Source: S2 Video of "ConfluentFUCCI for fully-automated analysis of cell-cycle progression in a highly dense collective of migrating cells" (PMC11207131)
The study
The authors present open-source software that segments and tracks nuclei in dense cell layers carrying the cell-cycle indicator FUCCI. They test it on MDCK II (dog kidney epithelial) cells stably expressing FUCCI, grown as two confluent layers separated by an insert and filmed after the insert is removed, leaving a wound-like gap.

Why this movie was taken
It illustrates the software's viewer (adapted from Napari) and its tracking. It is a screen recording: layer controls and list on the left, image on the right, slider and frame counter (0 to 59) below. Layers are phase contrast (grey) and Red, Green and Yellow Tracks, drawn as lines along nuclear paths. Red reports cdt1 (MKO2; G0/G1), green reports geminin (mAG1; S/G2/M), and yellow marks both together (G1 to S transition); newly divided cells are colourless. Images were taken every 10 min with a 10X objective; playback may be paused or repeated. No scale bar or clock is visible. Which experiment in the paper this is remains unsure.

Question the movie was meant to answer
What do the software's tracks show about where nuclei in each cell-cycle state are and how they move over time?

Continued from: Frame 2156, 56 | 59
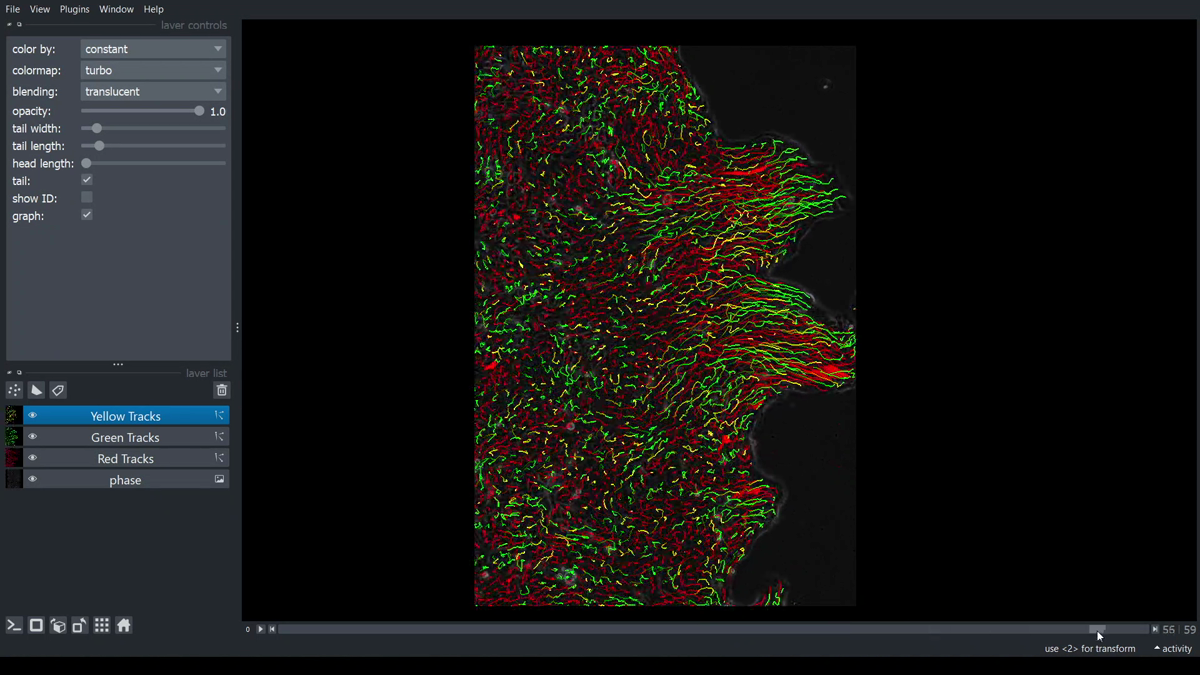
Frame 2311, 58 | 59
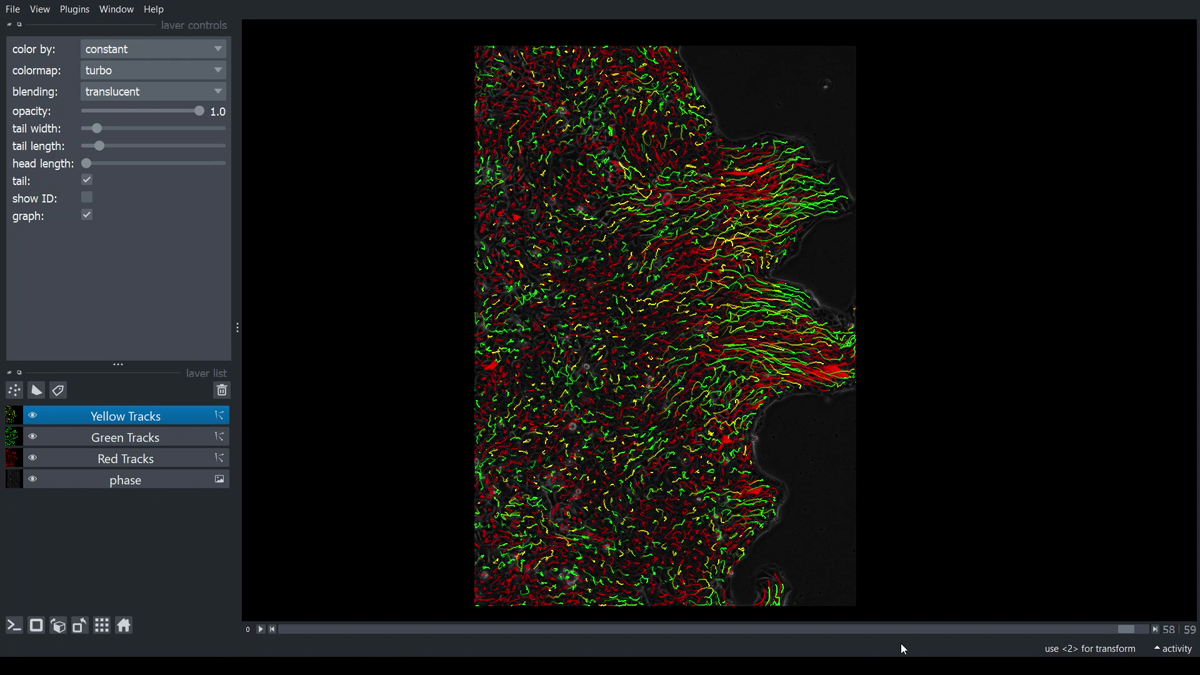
The sheet is still extending through its upper finger at the end of recording, so outgrowth has not yet run out. In these 20 minutes, the broad, geminin-rich front edges slightly farther into the gap, with leading nuclei still at the ends of long, aligned paths. The recess below the lower finger shows no clear gain, and the third bulge hardly changes. This fits local traction by edge cells continuing while the concave edge remains restrained. The separate cell group at the lower border moves a little farther into the field, independently of the third bulge.

Away from the fingers, nuclei keep short, poorly aligned paths, so long-range pull has not visibly recovered. Interior cdt1 tracks look slightly sparser, but 20 minutes is probably too brief for many cells to pass G1-to-S together. Slow nuclei and lost tracks could explain so small a change, so it adds little to the longer shift toward S/G2/M.

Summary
Freed MDCK cells crawl into open space while junctions hold them together, so pull at the front can be relayed to followers. At time point 0, the margin was nearly straight except for a heaped fold. Within 20 to 30 minutes, nuclei many rows behind the fold streamed toward the gap. By about 3.5 hours (22), paths across the middle of the layer were aligned, and two outgrowths flanked a notch. Drift in the far interior then fell to about a third of its earlier pace between about 3.5 and 5 hours (22 to 30), yet both fingers kept advancing, probably through traction at and near their fronts. Long drawn paths vanished later, because the viewer shows about five hours of fading track. A third bulge grew beside a recess that nearly stopped, while the notch partly closed, mostly after 38. Cdt1-positive G0/G1 nuclei dominated early; geminin-positive and double-positive tracks became gradually more prominent, suggesting G1-to-S progression. The upper finger was still advancing at 58, when a separate cell group had entered from below.

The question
Partly answered. Nuclei in all three labelled states are intermixed, and neighbours move in parallel whatever their state (22). Later, all three states move at about the same mean pace in the fingers, and at about a quarter of it in the interior, so position relative to the fingers predicts movement better than cycle state. Early on, cdt1-positive nuclei may have been somewhat faster, but states were not matched for position. Cdt1-positive nuclei dominate at 22; by 46 to 58, interior cdt1 tracks are sparser, and geminin-positive nuclei crowd the upper front while many cdt1-positive nuclei remain in the lower finger. The movie does not show whether stretch drives S-phase entry: there is no unreleased control, newborn cells are colourless, state switches can cut tracks, and dense cdt1 knots are probably linking errors.

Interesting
1. Deep flow fades while the fingers keep advancing. Outgrowth may become locally powered after the interior decompresses or loses relayed tension. Sure of the slowing, unsure of the cause. Test with traction and monolayer stress microscopy, or by laser-cutting a finger's base.

2. Two concave edges differ: the notch floor gains nearly half the upper tip's total advance, while the wider recess gains about a quarter and almost none after 30. Convergence of flank cells, with actomyosin shortening the tight arc, could explain this. Sure of the difference, guessing the mechanism. Test by imaging myosin, ablating the edge and patterning uniform adhesion.

3. The upper front becomes geminin-rich with a cdt1-positive group behind, while cdt1 tracks also thin out in the interior. Spreading could promote S-phase entry, or a shared stimulus such as fresh medium could act with transport of S/G2 cells. Moderately sure of the pattern, unsure of the cause. Test by following state-joined single-cell tracks with local density, an EdU pulse and an insert-retained control given the same medium.

